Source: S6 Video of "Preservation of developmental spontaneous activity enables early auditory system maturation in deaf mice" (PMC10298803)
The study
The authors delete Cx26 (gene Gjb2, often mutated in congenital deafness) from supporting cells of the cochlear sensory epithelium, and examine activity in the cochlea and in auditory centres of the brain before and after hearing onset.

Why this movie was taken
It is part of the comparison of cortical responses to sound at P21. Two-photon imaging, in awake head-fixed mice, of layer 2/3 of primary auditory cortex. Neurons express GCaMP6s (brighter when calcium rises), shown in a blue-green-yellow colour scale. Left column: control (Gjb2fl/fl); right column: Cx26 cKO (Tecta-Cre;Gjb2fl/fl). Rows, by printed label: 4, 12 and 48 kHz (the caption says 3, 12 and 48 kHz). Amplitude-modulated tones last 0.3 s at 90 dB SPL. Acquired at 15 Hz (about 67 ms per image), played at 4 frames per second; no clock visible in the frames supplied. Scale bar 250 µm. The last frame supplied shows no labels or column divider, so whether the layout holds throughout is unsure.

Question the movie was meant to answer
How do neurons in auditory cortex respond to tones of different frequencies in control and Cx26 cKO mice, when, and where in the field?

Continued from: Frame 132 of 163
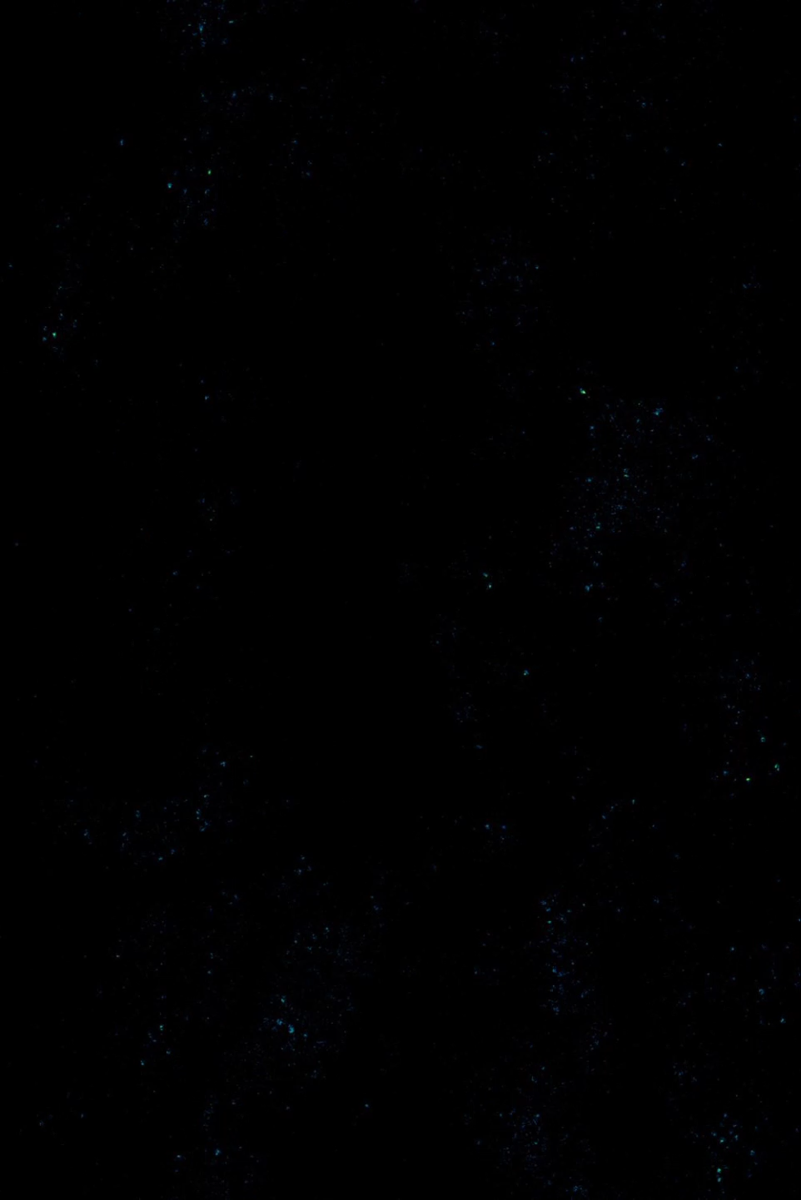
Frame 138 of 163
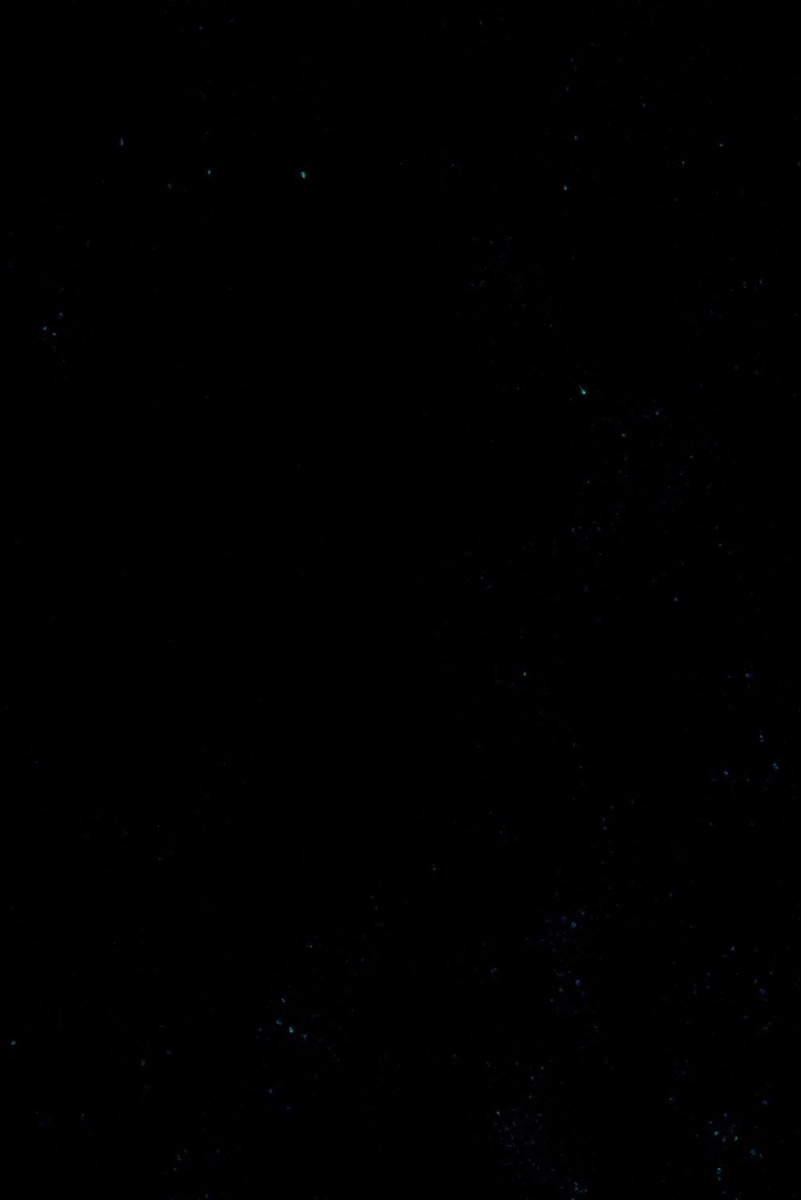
Layer 2/3 drops back toward quiet in both genotypes as the second wave ends, so it was a brief bout rather than the start of sustained activity. Control clusters at 4 kHz and the edge patch at 48 kHz fade within about 0.2 s, and the rekindled cKO 12 kHz patch dims over about 0.3 s. GCaMP6s usually decays more slowly than this, so these weak signals are probably just sinking below the display floor as firing stops.

In the control at 48 kHz, diffuse neuropil signal fades while a few central cell bodies stay visible, perhaps because they fired more or clear calcium more slowly. In the cKO, parts of the 48 kHz territory also persist.

Single neurons depart from the group: one control cell at 4 kHz brightens while its neighbours dim, and the previously noted cKO cell beside the 12 kHz panel stays bright. Both probably fire independently of the shared wave. Its shared decline is compatible with a trial event, but does not identify one.

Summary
Layer 2/3 neurons in auditory cortex receive cochlear signals through brainstem, midbrain and thalamus. Deleting Cx26 from cochlear supporting cells probably changes them through altered input and adaptation to it. Frames 21-42 hold one still map, which matches the later tone responses: broad active patches in the cKO and sparse ones in the control.

Live imaging starts at frame 43. Weak local bouts fade in both genotypes, and all panels are dark at frames 65-67, probably because a baseline is subtracted. Frequency labels at frames 72-87 probably mark the sound. Neurons and neuropil light up in frequency-dependent clusters, peaking about 0.5 s after label onset at 67 ms per image, or 0.7 s for the whole cKO 48 kHz panel. The signal fades over the next second (frames 87-102), partly at the pace of GCaMP6s. Parts of the cKO 48 kHz territory rebrighten (frames 103-117). A weaker bout peaks in both genotypes at about 3.8 s and subsides by frame 138; another follows in the control, mainly at 4 kHz, near frame 160.

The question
Partly answered. cKO neurons respond more strongly and across more territory at all three frequencies: at its height, activity covers about 16, 47 and 49% of the field at 4, 12 and 48 kHz, against roughly 4, 3 and 8% in the control. The cKO forms compact patches at 4 kHz and several patches or bands at 12 and 48 kHz. The control response is clearest as a compact 48 kHz group, with a fainter cluster in the same place at 12 kHz and patches at 4 kHz. Label onset gives only approximate timing: cKO signal appears within about 0.2 s at 4 and 12 kHz, later at 48 kHz. The result fits raised central gain, but apparently one field per genotype cannot exclude differences in expression, placement or arousal, and lingering signal does not prove longer firing.

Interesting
1. Unlabelled bouts return to the same places. A control patch beside the 48 kHz group, barely driven by the tone, is active before it and again near frames 112, 133 and 161; a 4 kHz patch does likewise. This favours spontaneous activity over a repeat response. Confidence is moderate. Silent trials with pupil and movement tracking would test it.

2. The cKO excess is mostly tied to sound. Tone responses are about 4 to 16 times brighter on the display than in control, whereas the bout near frame 130 is of similar size in both. After acoustic trauma in adult mice, excess gain comes with raised spontaneous activity (PMC9555866), so a purely evoked gain would differ. Confidence is low to moderate, since display intensity is not a linear measure and there is apparently one mouse each. Comparing silent-period event rates with evoked responses in several mice would test it.

3. The whole cKO 48 kHz response runs about 0.2 s behind 4 and 12 kHz. In other A1 recordings, high-frequency neurons respond faster than low-frequency ones (PMC6610078), so normal latency order does not explain it. Slower recruitment or different alignment of separate recordings could. The delay is clear, its cause uncertain. Electrical recording with exact tone times would separate these.

4. Several control cells at matching positions respond at both 12 and 48 kHz. The cKO maps for these tones are less alike than the control maps, so the larger response shows no sign of broader tuning. At 90 dB excitation spreads along the cochlea anyway. Confidence is moderate. Single-cell tuning curves across sound levels would test it.

